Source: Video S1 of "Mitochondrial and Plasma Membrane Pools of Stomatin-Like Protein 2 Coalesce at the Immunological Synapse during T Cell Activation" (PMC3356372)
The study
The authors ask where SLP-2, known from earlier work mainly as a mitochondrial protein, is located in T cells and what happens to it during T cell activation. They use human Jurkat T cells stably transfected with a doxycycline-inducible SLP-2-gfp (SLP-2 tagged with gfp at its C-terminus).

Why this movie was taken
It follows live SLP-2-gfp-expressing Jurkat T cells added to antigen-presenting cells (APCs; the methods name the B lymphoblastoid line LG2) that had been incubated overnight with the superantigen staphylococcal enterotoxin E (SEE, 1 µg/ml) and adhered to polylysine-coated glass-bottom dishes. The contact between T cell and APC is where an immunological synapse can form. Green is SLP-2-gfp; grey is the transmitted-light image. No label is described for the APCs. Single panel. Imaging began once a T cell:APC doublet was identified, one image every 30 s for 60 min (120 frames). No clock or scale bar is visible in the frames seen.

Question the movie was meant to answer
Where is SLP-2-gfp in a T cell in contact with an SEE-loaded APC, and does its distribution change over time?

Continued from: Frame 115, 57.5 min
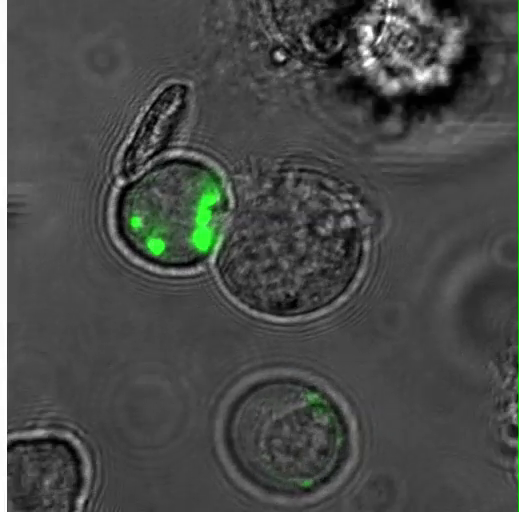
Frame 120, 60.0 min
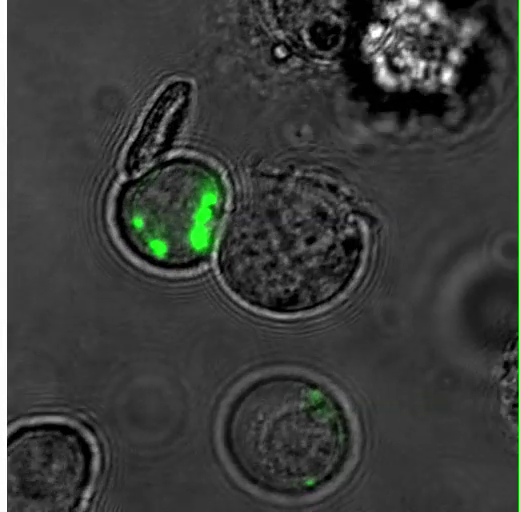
The T cell ends the hour with most of its SLP-2-gfp still packed along the APC and a smaller share at the far pole. The synapse-side column keeps its length and position, so the chain that closed up earlier has stayed together. At the far pole both spots persist, the lower one becoming slightly longer and more angular, probably as mitochondria shift locally. Nothing crosses between poles. The contact bias was present from the first frame, so this movie shows its maintenance and internal rearrangement better than its formation, and it cannot separate mitochondrial from plasma membrane SLP-2-gfp.

The APC's distal bulge narrows to a pointed flap around 59.0 min and stays that way, while a thin ruffled border stands clear of its granules above. Actin remodelling probably continues there. Dark, vacuole-like spots become clearer in its cytoplasm, but the focus shifts at the same time. The weak neighbour's upper patch spreads slightly without any synapse.

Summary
SEE bridges MHC class II on an APC to T cell receptors. In other T cells this signalling remodels actin, brings the centrosome to the synapse within minutes (PMC7817182) and gathers mitochondria there, supporting calcium signalling and ATP supply. Here the T cell stayed attached to its presumed APC for an hour. SLP-2-gfp already formed a thick band facing the APC at 0 min, with smaller puncta at the far pole. The band became a crescent by about 10 min, then two lobes with a dim gap by 17 min. From about 43 min the upper lobe shrank and the lower one extended into the gap, giving a beaded chain by 47 min that closed into a shorter column by 55 min and lasted to 60 min. Far-pole material gathered at 18 to 20 min, loosened, condensed again by 24 min and then kept a compact body for most of the hour, with smaller clusters forming and fading beside it. This body also drifted along the cell toward the lower contact margin: its gap from the contact pool fell from about half to about a fifth of the cell's diameter. This behaviour fits mitochondria shifting in the thin cytoplasm around the nucleus. No material was seen crossing between the poles. The APC repeatedly ruffled and probably blebbed, mostly away from the contact.

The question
The movie answers this partly. About two thirds of the visible SLP-2-gfp lies on the T cell's APC-facing side almost throughout (61 to 74%, lowest at about 21 min when the far-pole pool is most gathered); saturation probably makes this an underestimate. Its distribution does change, from band (0 min) to two lobes (17 to 43 min) to column (55 to 60 min), but these are mainly rearrangements within each pool, and the contact pool does not gain signal. Because the contact bias was present at the start, its formation and its dependence on SEE were not seen. Saturation, a single plane, focus drift and a slow late loss of total signal prevent measuring recruitment. At 60 min the column sits slightly inside the cell edge, favouring organelles, but a plasma membrane pool cannot be excluded. Asymmetry alone does not prove activation: the APC-free neighbour shows weak, one-sided signal, and in the paper's other movies an unstimulated T cell has bright clusters unevenly placed around its nucleus, above a thin peripheral rim, while an antibody-stimulated T cell with no APC in view has a thick band along one side of its nucleus.

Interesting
1. The contact pool opens into two lobes (17 to 43 min), then closes into a column (55 to 60 min). The lobes could be a cross-sectioned mitochondrial ring that later filled in, perhaps as the centrosome or nucleus shifted. Confidence in the change is fairly high; in a ring, low. Unsaturated z-stacks with mitochondrial, centrosomal and nuclear markers would test it.

2. The far-pole pool survives the hour but is more mobile: from one frame to the next the contact pool's outline overlaps by about 87%, the far-pole pool's by about 69%. It also creeps toward one contact margin without being seen to join it. Synapse-side organelles may be tethered more strongly, with the distal pool slowly drawn in, or the T cell's contents may simply rotate. Confidence in the mobility is moderate, because small pools and focus shifts lower overlap; in directed transport it is low. Photoactivating one pool and tracking exchange, with and without nocodazole, would test this.

3. The APC makes repeated spikes, ruffles and rounded protrusions away from the T cell, prominent at 42 to 50 min and still ruffled at 60 min. These could be a response to synaptic signalling, ordinary motility or stress. Confidence in the protrusions is high; in a link, low. F-actin imaging in isolated APCs and in doublets with or without SEE would help.

